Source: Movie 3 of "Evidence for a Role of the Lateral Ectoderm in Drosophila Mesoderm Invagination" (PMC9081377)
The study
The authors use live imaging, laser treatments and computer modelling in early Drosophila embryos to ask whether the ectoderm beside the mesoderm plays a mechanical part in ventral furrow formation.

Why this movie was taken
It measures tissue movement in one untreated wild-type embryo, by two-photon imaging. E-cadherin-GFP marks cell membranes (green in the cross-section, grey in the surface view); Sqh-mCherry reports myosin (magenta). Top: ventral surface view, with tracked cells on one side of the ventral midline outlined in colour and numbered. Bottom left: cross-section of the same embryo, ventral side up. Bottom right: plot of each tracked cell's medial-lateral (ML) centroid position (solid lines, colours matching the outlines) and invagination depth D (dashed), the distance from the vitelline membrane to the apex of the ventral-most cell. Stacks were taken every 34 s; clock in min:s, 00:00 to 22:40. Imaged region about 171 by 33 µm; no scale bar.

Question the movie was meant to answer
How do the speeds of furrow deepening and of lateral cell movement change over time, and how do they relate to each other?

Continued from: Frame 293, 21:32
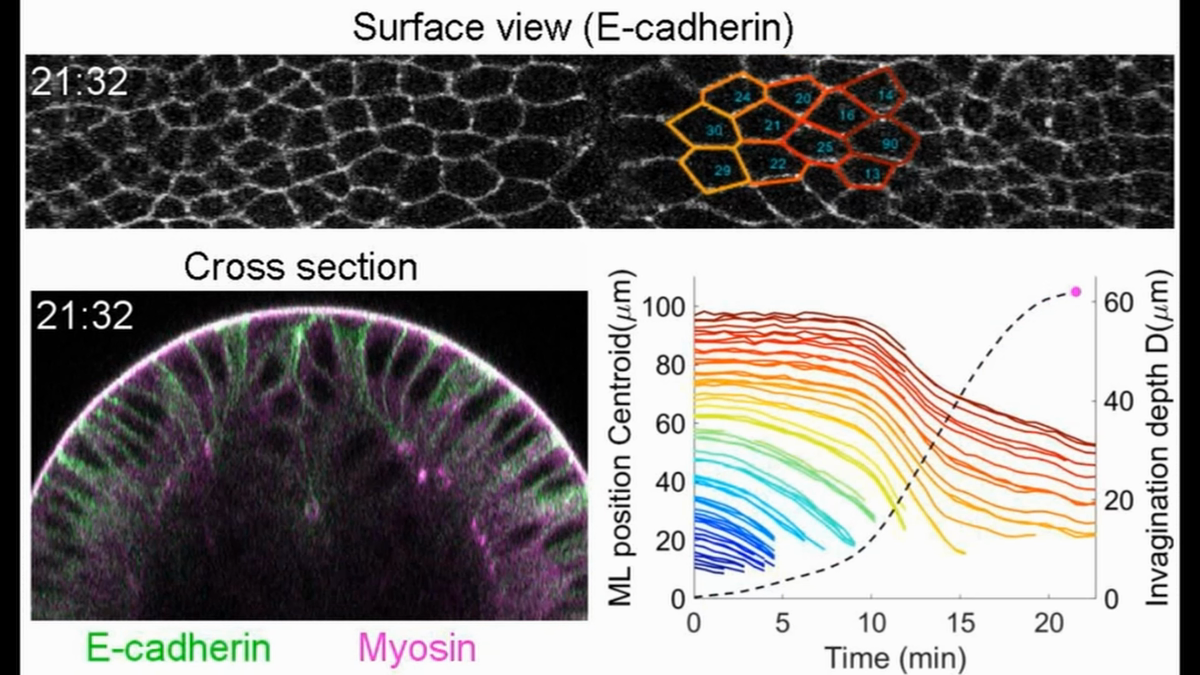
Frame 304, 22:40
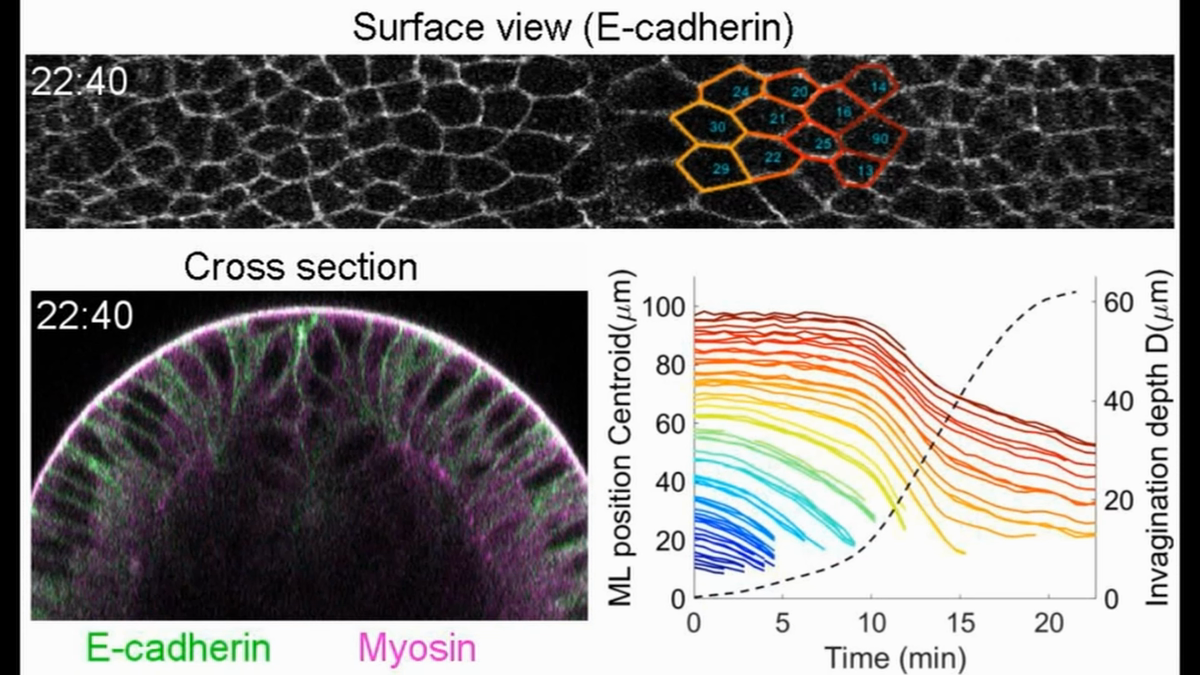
The mesoderm is now internalized, and the tracked ectoderm makes only a small further advance. D is not measured after about 21:30, so the plateau near 62 µm cannot be followed further. The outer tracked cells move about 1.5 µm medially while the innermost hold still, so the patch compacts by several percent. Lateral cells on the untracked flank still converge by roughly 3–4 µm. That fits force from farther out or early germband convergence better than recoil alone.

In cross-section, a closed E-cadherin seam, brightest at the surface, joins the two flanks at the midline. The deep ring is gone, which weakens my reading of it as a remnant lumen; that end may have left the optical section. The bright basal myosin spots on the flanks have also faded into diffuse signal, consistent with ring disassembly.

Over the whole movie, medial movement near the midline began before deepening, and distant ectoderm and furrow accelerated together from about 9–10 min. Ectodermal speed peaked near 12:30, then fell while D kept rising fast until about 15 min, and picked up briefly after deepening had stopped. Their coupling is therefore strong but incomplete, and cannot by itself separate pull from push.

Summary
Mesoderm apices contract, and adherens junctions pass that tension to neighbouring cells. From 00:00 to about 06:00, ventral cells narrowed apically, lengthened, and let their probable nuclei sink basally, while nearby cells moved medially and stretched; depth stayed below about 5 µm and cells beyond 80 µm barely moved. Apical Sqh-mCherry became visible from about 04:00, and by 05:06 the apices had begun to leave the vitelline membrane; by 07:56 they formed a shallow cup. Basal myosin faded, most completely in ventral cells, probably leaving their bases easier to widen. Ventral cells reached about 50 µm tall near 08:30–10:00. The furrow then plunged, holding near 6 µm/min from about 11:20 to 15:18, while the ectoderm slid medially as a sheet and lateral cells thinned. The faint ventral bases kept moving inward, but more slowly than the apices, so mesoderm cells shortened while being carried in. Ectodermal movement slowed after about 12:30, the furrow walls closed into a seam, and deepening slowed after about 15:18. Depth approached a plateau near 62 µm by 21:30, while lateral ectoderm still advanced.

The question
The movie clearly answers how the speeds change, in one embryo. Deepening was slow (below 1 µm/min) until about 05:00, accelerated sharply after about 09:00, stayed near 6 µm/min until about 15:18, then declined. Medial movement depended on position: cells near the midline moved first, whereas distant ectoderm joined at about 09:00, peaked near 6 µm/min around 12:28, about as fast as the furrow, and fell to 2–2.5 µm/min by 15:52. Fast deepening and distant ectodermal movement therefore began together, but the ectoderm slowed first while the furrow kept sinking (13:36–14:44), and it moved again at about 3 µm/min at 20:24–21:32, when deepening had almost stopped. The mechanical relationship is answered only partly, because these timings cannot separate pull from push. In other embryos, blocking ectodermal movement stops the furrow from deepening [PMC4846315], so inflow is needed even if it is not the driver.

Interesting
1. The medial-lateral strain reversed late. The tracked sheet stretched until about 15:00, slid as a unit by 17:34, then lost about 14% of its length by 22:40 as outer rows outran inner ones. Elastic recoil, a push from farther out or early germband extension could explain this; the anterior-posterior shift from about 17:34 favours the last. I am sure of the reversal, unsure of its cause. Laser cuts lateral to the patch at about 18:00, with wider tracking, could distinguish them.

2. Cells flanking the constricted zone stretched strongly while distant cells stayed nearly still until about 8 min. In other embryos these are peripheral mesoderm cells [PMC4846315]. They may act as a compliant buffer that delays force transmission. The stretch is clear, the buffering a guess. Locally stiffening these cells optogenetically should make distant movement start earlier.

3. The lateral epithelium, 45–65° from the midline, thickened by about 6 µm until about 07:00–08:30, then thinned by roughly 2–5 µm, mostly before 12:30, just as distant cells began to move. Thinning could follow from stretching by the furrow, or could be active shortening that makes the sheet expand and push; in snail mutants the lateral ectoderm shortens without a furrow [PMC8896829]. I am confident of the thinning, unsure of its cause, because tissue also flows through the measured region. Following the height of individual tracked cells, with and without a furrow, would test this.

